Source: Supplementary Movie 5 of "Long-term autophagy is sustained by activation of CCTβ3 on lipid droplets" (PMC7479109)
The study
The authors ask where the phospholipid for autophagic membranes comes from, and what CCTβ3, an isoform of the rate-limiting enzyme of phosphatidylcholine synthesis, does in autophagy during short and prolonged starvation. They use mouse embryo fibroblasts and cultured human cancer cells.

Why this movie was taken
It belongs to the part on U2OS, a human osteosarcoma line, in which CCTβ was knocked out by CRISPR/Cas. The text cites Movies 4 and 5 together for live imaging of GFP-LC3 in CCTβ-null U2OS; this file is most likely CCTβ-null cells, but its own caption does not give the genotype. Green is GFP-LC3, a marker of isolation membranes and autophagosomes. Related experiments used about 24 h in amino acid-free, serum-free medium (EBSS); the starvation time for this movie is not confirmed. Single panel, one colour, fluorescence microscopy, 60 frames. The methods give one image every 30 s for live imaging; no clock or scale bar is seen in the frames checked.

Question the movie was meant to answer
What do the GFP-LC3-labelled structures look like in these cells, and how do they behave over time?

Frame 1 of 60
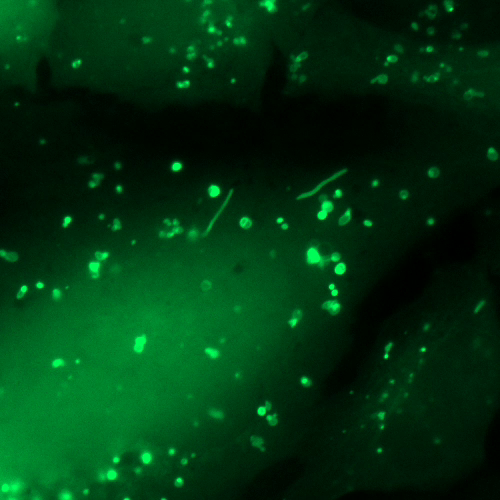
These are human U2OS cells, most likely lacking CCTβ and probably starved, in the middle of autophagy. In this pathway, cytosolic LC3 is conjugated to phosphatidylethanolamine on an isolation membrane, which expands into a cup, closes around cytoplasm as a double-membraned autophagosome and then fuses with lysosomes, where acidity quenches GFP and enzymes degrade the cargo. Expansion consumes phospholipid, mostly phosphatidylcholine, whose synthesis is paced by CCT. CCTα, the other isoform, presumably remains, so supply should be reduced rather than abolished; in hamster cells, loss of CCTα activity itself compromises autophagosome formation and maintenance (PMC7469489). The movie therefore asks what LC3 membranes look like, and how they behave, when that supply is probably limited.

The cells already hold many LC3 structures, so autophagy began well before filming. Some are rings with dim interiors, as expected of LC3 on the surface of a vesicle or a rounded cup; others are filled, very bright bodies, often clustered, which could be stacked membranes, LC3-rich cargo or aggregates. The central cell also contains two long, thin LC3-positive rods, and a neighbouring cell has a short one. These are not the usual spherical autophagosomes; they might be tubules, flattened membranes seen edge-on or LC3 on another linear structure. Diffuse GFP-LC3 shows that an unconjugated pool remains, though its brightness also reflects cell thickness and expression. One frame cannot show whether any structure is growing, closing or stalled.

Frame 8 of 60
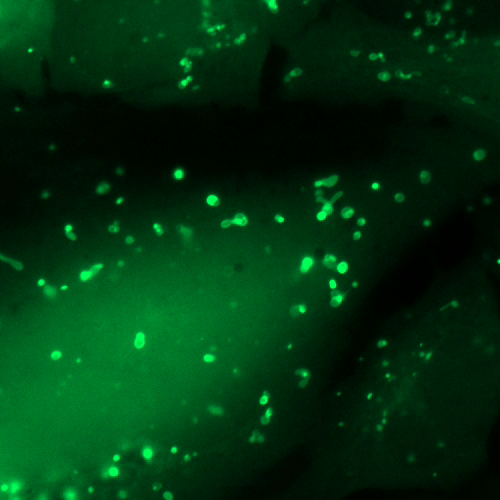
The LC3 membranes prove deformable: one of the central cell's two long rods shortens to about half its length between frames 1 and 2, becoming a tapered, ring-like body, so it is probably a flexible tubule or flattened sac, not a stiff filament. It stretches again with a bulge along it, then lies against a ring as a dumbbell; whether they fuse or only touch cannot be resolved. The other rod bends into a hook, opens into an oval ring by frame 4 and ends as a short, broad lobe. Tilting out of focus could shorten a rod, but would not readily explain the bulges or the ring.

Shape changes also run the other way and back. An oval between the bright bodies and the cell edge throws out a long, thin tail toward the edge by frame 3, crumples as the tail withdraws and is a ring again by frame 8, while a short arm extends from the bright bodies nearby. A taut sphere cannot stretch like this, so these compartments probably have spare membrane for their volume, perhaps pulled by motors along microtubules. By contrast, several filled bright bodies barely change shape.

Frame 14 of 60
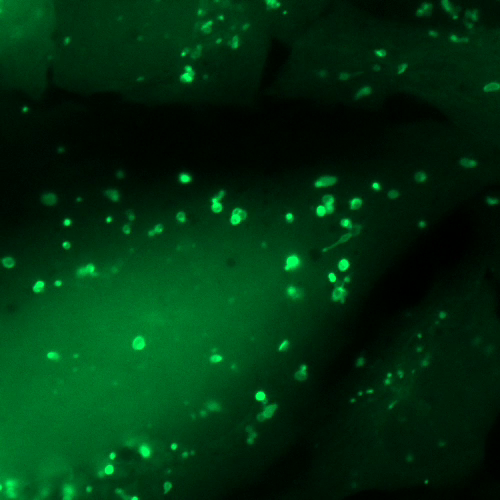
The LC3-positive membranes switch between rounded and drawn-out forms in both directions, within one or two frames (30 to 60 s if the stated rate applies). Beside the bright bodies on the right of the central cell, a ring disappears as a tailed body appears next to it, probably the same compartment being stretched. Its thin tail first points toward the cell edge; later it bends, appears forked, then tapers toward the cell interior with a bulge midway. This suggests pulling from changing directions, perhaps by microtubule motors, on slack membrane.

Meanwhile the dumbbell withdraws its lobe into a compact ring cluster, the neighbouring arm retracts, and a rod at the far left rounds into a ring. Such fast, reversible changes fit existing membrane being reshaped better than lipid-driven growth, but do not show whether these compartments are closed.

The filled bodies are not all inert, as I implied: one stays compact, then resolves into a ring with a short stalk, so it was probably folded or clustered membrane.

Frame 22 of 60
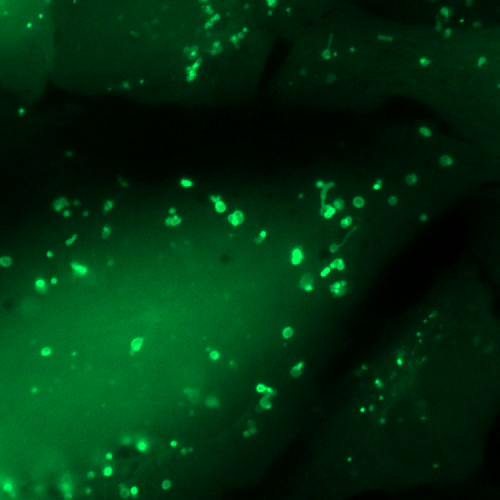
A single LC3 compartment near the lower right margin of the central cell now shows the whole shape cycle in isolation. A short, oblong body stretches about 2.6-fold into a straight rod over four frames (14 to 18), then thickens from one end and rounds into a ring between frames 21 and 22. Its summed LC3 signal varies by only about a fifth throughout, so a roughly fixed amount of LC3-bearing membrane is being reshaped, with no sign of growth to match the stretch. The ring is wider than the rod and much shorter, so a rigid disc or tube simply tilting cannot explain it. The membrane was probably pulled out and then relaxed; a flat sheet curling into a cup is an alternative, and closure is not resolved.

Pulling still seems local. The tailed body's midway bulge shifts to its inner end and rounds up, leaving a thin tail toward the cell edge, while a body lower down extends a tail that soon retracts. The oval at the upper edge becomes a forked tubule reaching the ring cluster, perhaps drawn along more than one track; contact does not prove fusion. A neighbouring cell also carries a ring with a straight tail, so the behaviour is not peculiar to one cell.

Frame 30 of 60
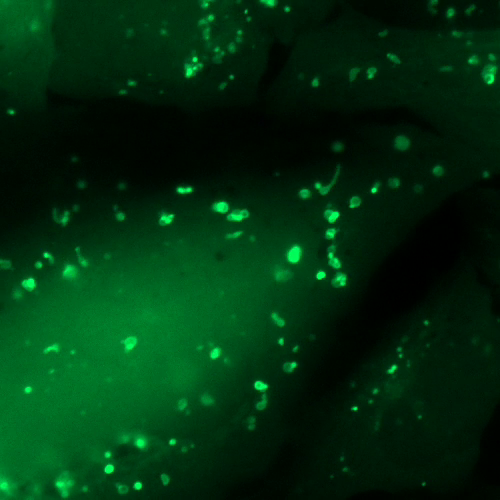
The deformable LC3 membranes go through repeated shape cycles without maturing visibly. The ring that had just rounded up near the lower right margin of the central cell is oblong with a lobe by frame 24, becomes a two-lobed body and ends as a thick, oblong one, its summed signal changing little. Rounding was therefore not an end state and need not mean closure, and its membrane probably still has slack.

The forked tubule pulls away from the ring cluster almost at once, changes its branching, and becomes a single curved, tapering tubule pointing toward the upper cell edge. That contact was touching or tethering, with no lasting fusion. The tailed body behaves differently: by frame 24 its tail runs to the bright body above it, and it shortens as the two draw closer and the round end settles against the bodies below. A faint strand still spans the gap at frame 30, so the link is probably a tether or a tail under less tension, rather than a tail simply let go. A line of compartments now stands along the right margin.

Near the lower right margin, a thin strand bridges a bright body and a neighbouring ring at frame 24 only, another brief contact. A small body then appears beside that ring, perhaps a shed lobe, but a neighbour drifting into view is equally possible. The brightest filled body stays compact, so not all LC3 structures share this slack.

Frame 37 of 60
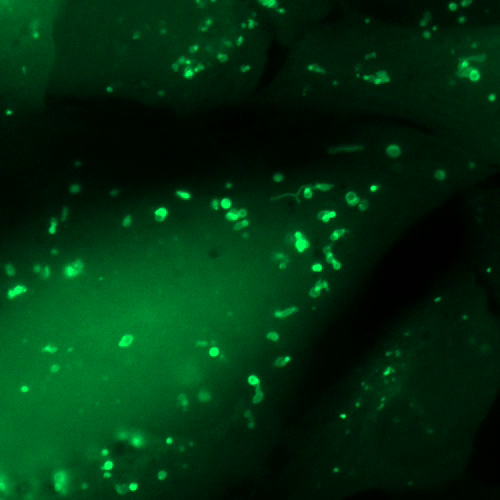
LC3 compartments that looked relaxed and round can still be drawn out quickly. Near the upper edge of the central cell, a dim, rounded body becomes oblong at frame 36 and a long, thin rod by frame 37, while a ring of similar size beside it stays round. Drift through focus alone would not explain this shape change, so membrane slack or pulling probably differs between neighbours.

The curved tubule shortens almost at once, re-extends as a straight rod by frame 36, and one frame later a thin, branched tubule reaches toward the cell interior beside an oblong body and a ring. This could be the same membrane pulled along a new track, or a separate compartment entering focus.

Near the lower right margin, the oblong body is compact only at frame 32 and oblong again one frame later. A small LC3 dot then approaches and meets it at frame 34 to 35; the combined body holds about the summed signal of both and is one smooth rod by frame 37. This is a candidate fusion, although close docking below the resolution would look the same.

The brightest filled body, which I called compact, develops lobes from about frame 35, so it may be a loosening cluster, although a neighbour docking is possible.

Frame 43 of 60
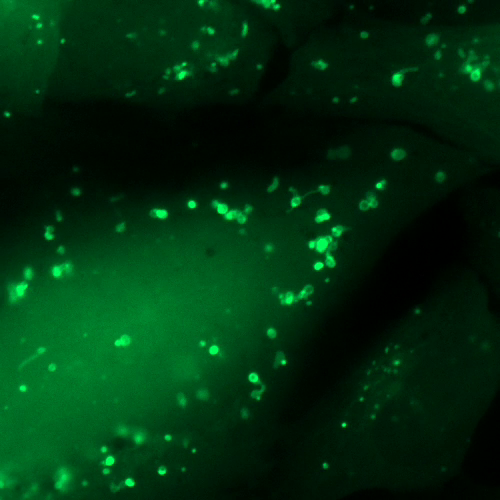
LC3 compartments are now gathering and parting as well as changing shape. Near the right margin of the central cell, a lobed ring moves onto an oblong body that has just rounded up. By frame 39 they form one mass, which briefly tapers toward the cell edge, but a ring and a bright group are distinguishable again by frame 43. That fits clustering or tethering better than complete fusion. The brightest body travels with its lobes, first inward and then across to a chain of rings by frame 42. Its moving as a unit supports a bound cluster, probably carried by microtubule motors.

Slack membrane still relaxes: the rod near the upper edge broadens into a two-lobed body. The branched tubule gives way to a thin strand spanning a ring and a rounded body from about frame 40, perhaps a drawn-out membrane neck or an overlapping tail; continuity between them is unresolved. By frame 43, bulb-and-tail forms also appear at the far left and in a neighbouring cell.

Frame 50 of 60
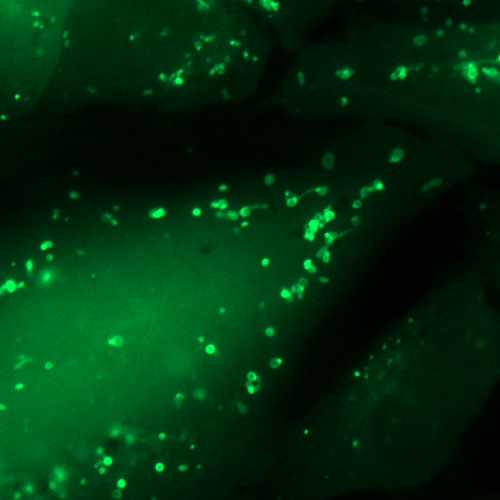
A ring cluster near the upper edge of the central cell sends out a long LC3-positive tubule between frames 47 and 48, far too fast for new phospholipid synthesis, so existing membrane was probably pulled from its slack store. The tubule first reaches a dim body at the cell edge, then by frame 49 swings away to arc toward the neighbouring ring, and by frame 50 has shortened to a tail. Neither contact leaves a visible lasting connection, which favours brief touching over fusion.

In contrast, the strand joining the ring and rounded body nearby persists while both shift slightly, making a membrane neck or stable tether more likely than chance overlap.

Elsewhere, the two-lobed body near the upper edge rounds up, while a round one farther right elongates. Near the lower right margin, a hooked tubule curls into a loop beneath a ring; this could be a bent tubule or a cup seen in section, and closure is unresolved. The brightest cluster gathers neighbours whose outlines remain distinct, again fitting clustering.

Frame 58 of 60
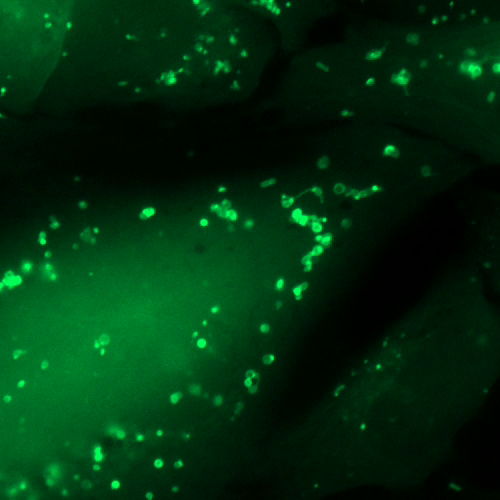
LC3 membranes keep changing shape and gathering without visible maturation. A ring group near the right margin of the central cell opens out by frame 51, then separates into a slender rod and a bright body by frame 53. The rod reaches the chain of rings above and shortens into it by frame 57. Outlines stay distinct along that chain, so docking or clustering still explains it better than fusion, though membrane exchange cannot be excluded.

Pulling can be steady as well as brief. One body in the chain holds a tail toward the cell edge until frame 57, and the tail is gone by 58, so release or retraction can follow minutes of sustained extension. Farther toward the cell's upper right end, a hooked tubule links a bright body to a ring and by frames 54 to 55 has become a broad oval sac, as a slack tubule would when it relaxes.

The strand between the ring and rounded body survives the whole interval while its ends shift, strengthening the case for a neck or tether. By frame 58 the rounded body also extends a hooked tail, so it may be pulled at more than one point. The loop near the lower right margin persists too, with small rings along its inner side; enclosure and closure remain unresolved. In the neighbouring cell at lower right, a bright dot apparently becomes a short rod.

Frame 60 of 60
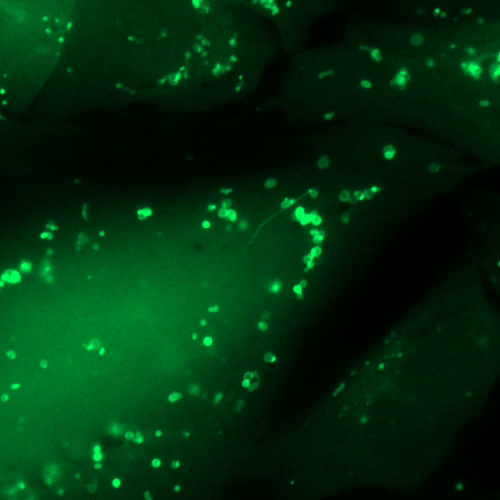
LC3 membrane is still being drawn out at the end. Between frames 59 and 60, a very thin, kinked tubule extends from the strand by the upper edge of the central cell far into the interior, probably pulled from existing membrane along a microtubule. It runs in line with the rounded body and past the ring, now an oblong body beside it, while the rounded body's hooked tail disappears. This weakens my neck or tether reading: the strand may be the rounded body's own tail lying against the ring, although a new tail from the ring cannot be excluded.

In the upper-right neighbour, a tailed body's tail switches direction, while a rod near the central cell's upper edge rounds up. The brightest cluster tightens, then a gap opens below it, again fitting reversible association.

Overall, these presumed CCTβ-null cells hold slack, deformable LC3 compartments that stretch, relax and cluster without visible maturation. Without a control here, the movie cannot assign this to CCTβ loss or show whether they close.

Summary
In autophagy, LC3 is conjugated to lipid on isolation membranes, which expand using phospholipid, close around cytoplasm and normally fuse with lysosomes. These U2OS cells, probably CCTβ-null and starved, already hold many LC3-positive rings, bright bodies and rods at frame 1. Over 60 frames (about 30 min if the stated rate applies), existing compartments are mainly remodelled: the number of separate LC3 structures stays near 105 to 120 in the field, with no net build-up or loss. The first two rods shorten and widen by frame 8. A body near the central cell's lower right margin stretches 2.6-fold by frame 18 and rounds up by frame 22 while its LC3 signal stays within about a fifth; it is compact again at 32 and rod-like at 37. Tubules form within one frame interval (47 to 48, 59 to 60), too fast for new lipid synthesis, so slack membrane is probably pulled out, perhaps by microtubule motors, and relaxes on release. Compartments line up from about frame 28 and cluster more from 38, partly separating again. No compartment visibly matures, although GFP-LC3 alone reports neither closure nor lysosomal fusion well.

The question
The movie answers the descriptive question clearly. The LC3 structures are rings, filled bodies, clusters, rods and tailed or branched tubules (frames 1, 14, 37, 50, 60). They change shape reversibly, often within one or two frames, and cluster. Most contacts leave no lasting union, but one small dot joins a body at frames 34 to 35 and the pair becomes a single smooth rod, a candidate fusion. Similar shapes occur in neighbouring cells.

It answers the mechanistic question only partly. Fast stretching at roughly constant LC3 signal supports flexible membrane with excess area for its volume, but closure, cargo and lysosomal identity are unresolved. Movie 4, another GFP-LC3 field, shows mostly small puncta but also a brief forked tubule; its genotype, starvation time and magnification are unconfirmed, so it is no control. The behaviour cannot be assigned to CCTβ loss.

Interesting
First, neighbouring compartments differ: one stretches into a rod while a similar ring stays round (frames 36 to 37), and one tail is held toward the cell edge for minutes before going (gone by 58). Either slack or motor attachment could differ; I am confident of the difference, not its cause. In other cells, kinesin-1 draws reformation tubules from autolysosomes during starvation (PMC6697732), so some of these could be autolysosomes. LAMP1 with LC3, acute nocodazole and kinesin-1 loss would separate these.

Second, clusters near the central cell's right margin gather while outlines stay distinct (frames 43 to 60). This could be tethering with inefficient fusion, at moderate confidence. Photoactivating LC3 in one member would reveal membrane exchange, and co-imaging LAMP1 and syntaxin 17 would identify the partners.

Third, a persistent loop near the lower right margin holds smaller rings along its inner side (frames 50 to 60). It might be an isolation membrane engulfing other compartments, a bent tubule or LC3 on a single-membrane endolysosome; confidence is low. Correlative electron tomography, a HaloTag-LC3 closure assay (already used in U2OS, PMC6054611) and FIP200 loss, which should spare LC3 on single membranes, would discriminate.

